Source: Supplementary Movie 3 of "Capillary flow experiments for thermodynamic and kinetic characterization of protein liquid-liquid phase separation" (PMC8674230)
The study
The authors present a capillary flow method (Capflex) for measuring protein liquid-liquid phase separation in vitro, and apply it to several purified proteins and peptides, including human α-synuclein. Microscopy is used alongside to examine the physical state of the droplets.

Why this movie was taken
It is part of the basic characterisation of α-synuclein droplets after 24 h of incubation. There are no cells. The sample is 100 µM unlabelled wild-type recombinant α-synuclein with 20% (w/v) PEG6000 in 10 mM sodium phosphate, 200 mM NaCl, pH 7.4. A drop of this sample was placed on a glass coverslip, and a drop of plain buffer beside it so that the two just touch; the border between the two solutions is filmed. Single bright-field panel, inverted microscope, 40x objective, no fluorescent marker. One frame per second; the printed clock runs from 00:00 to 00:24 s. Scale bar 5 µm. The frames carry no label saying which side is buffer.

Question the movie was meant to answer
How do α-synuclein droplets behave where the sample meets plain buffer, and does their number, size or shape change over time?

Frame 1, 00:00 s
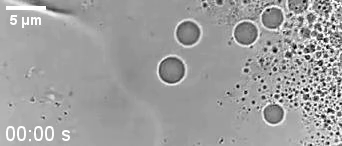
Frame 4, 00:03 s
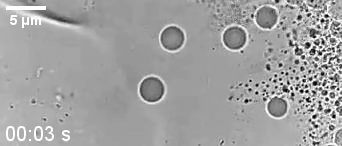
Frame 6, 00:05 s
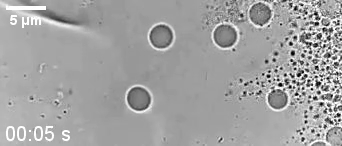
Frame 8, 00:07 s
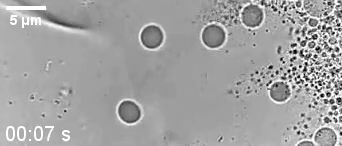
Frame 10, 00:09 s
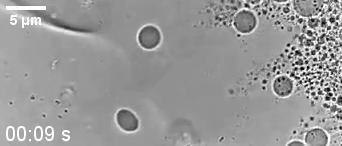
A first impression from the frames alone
Bright bodies on the buffer side drift toward the sample and speed up, opposite to the advancing droplets. Seen: while the dark specks stay almost fixed, small bright bodies move toward the refractive line. I estimate that the clearest one covers about 2 µm in the first 8 s but close to 1 µm per second by frames 20-24. The large droplets come the other way. The notes used only the stationary specks and missed this. Inference: material converges on the line from both sides, so the border acts as a converging, extensional flow, which would also stretch the foremost droplet parallel to the line. The bright contrast suggests bodies away from the focal plane. Solutal Marangoni flow, density-driven convection or diffusio-osmosis in the PEG gradient could drive it.

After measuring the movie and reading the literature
Buffer-side specks flow toward dissolving protein droplets
In one movie of a drop of α-synuclein droplets touching a drop of buffer, the bright specks on the buffer side drift toward the sample and speed up about threefold while most droplets come the other way; the cause of this motion was not tested.

What could not be tested comes first. There is one border movie, one focal plane, no tracers and no density control, so no driver of the motion can be named with confidence.

The movie is offered as evidence that day-old α-synuclein droplets dissolve on meeting buffer. The finding asks whether the buffer side moves too. It does. Against six of six fixed specks, 4 of 4 bright features that travel more than 2 µm go toward the refractive line and none away; they form two clusters, so perhaps only two independent bodies. Shuffling the frames almost abolishes such tracks, 1 in 20 runs. The clearest body travels 10.0 µm almost straight, from 0.24 to 0.71 µm/s between first and last third; the second goes from 0.28 to 0.73.

'Opposite to the droplets' needs narrowing. Three of three tracked droplets first come toward the buffer, but two of three turn: one downward, and one, after stalling near frame 11, back to the right and up with the bright bodies. The third keeps coming and ends 4.6 µm from the leading bright body.

So material approaches the border from both sides in projection. A fixed stagnation line would make bodies slow as they near it, and they do not. A droplet going back while another passes it suggests layered or overturning flow, which I put at 50%; an in-plane, moving or strengthening saddle stays at 30%. Height is unmeasured. I had read the returning droplet's softer edge as a change of height, but the third droplet softens too without returning, so that support is withdrawn. Particle drift in the PEG gradient is unlikely, since polystyrene goes to lower PEG. Stretching of the foremost droplet by flow is plausible, but it is one droplet, and it is losing area at the same time.

The passages read in the paper describe dissolution only. Fig. 5d uses this recording and confirms the buffer side, but marks and plots none of the bright bodies. The supplements and movie description add nothing on flow. The figure's time labels disagree with the movie clock: with them the body still moves faster later, but as a jump and plateau. Other movies have no border and show little net drift.

The nearest paper opened moves condensates in salt gradients while suppressing advection. Gradient-driven convection is well known; what is left as new is this one example. Its use is as a caution for two-drop dissolution assays.

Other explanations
1. In-plane converging (saddle) flow at the line, the first reader's view, also stretching the foremost droplet: about 30%. For: D1 and D2 part; B2 and D3 close; D1 elongates roughly parallel to the faint line (eccentricity 0.27 to 0.97). Against: a fixed stagnation line predicts slowing on approach, but B1, B2 and U1 speed up to the last frame in which each is tracked; D2 reverses while D3 passes the other way. A saddle that moves, strengthens with time, or lies beyond the line is not excluded. D1 loses area throughout (484 to 156 px), so its shape cannot be given to flow alone; n = 1 of 1 stretched droplet.
2. Solutal Marangoni flow at the free surface: about 12%. Surface not imaged; could act with density.
3. Diffusio-osmosis at the glass: about 5%. Direction fits (liquid to high PEG, theory in PMC11194826); D2's reversal is not explained.
4. Diffusiophoresis in the PEG gradient: about 2%. Polystyrene goes to lower PEG, the opposite way; the bright bodies' material is unknown.
5. Stage drift, focus change, splicing or tracker linking: about 1%. Specks are the reference; 10 µm lateral travel is not focus; shuffled frames give 1 false track in 20 runs.

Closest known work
Nearest opened: PMC10402192 (by keyword): salt gradients transport peptide-ssDNA condensates and affect their dissolution; a hydrogel suppresses advection, and the discussion names Marangoni and gravity-driven flows as able to segregate condensates. Same: condensates moving in a solute gradient. Differs: no open drop-drop border, advection suppressed.
PMC11194826 (opened by keyword): polystyrene in PEG gradients goes to lower PEG; diffusio-osmosis theory is the other way. Same solute type; no droplets, opposite particle motion.
PMC7568292 (could not be opened; title only): diffusio-osmotic and convective flows from a nonelectrolyte gradient; by title perhaps nearer, untested.
PMC11924236 (not opened; abstract opening): theory of solutal buoyancy flows in microchambers.
Left as new: only the example itself, two-sided motion at a PEG/α-synuclein-buffer border, in one movie.

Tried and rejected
Whole-patch phase correlation was jittery; specks were used instead. Automatic ridge finding of the faint line by rows failed; only the dark part of the line, columns 60-100, was used. Edge sharpness as a sign of height was dropped: D2 and D3 both soften. Whether B1 crosses the line and reappears as U2 (frames 19-21) is undecided; frame 18 holds only a streak that may be compression. The systematic tracker gave two dark tracks along the rims of B1 and B2 (same direction), one apparent dark move from (70,93) that is stationary in its first half and looks like a wrong link, and one dark track from (125,106) moving down, near D1 and probably its rim; none was counted. A flow-gradient fit was not made: too few bodies, unknown heights. One script failed on syntax.

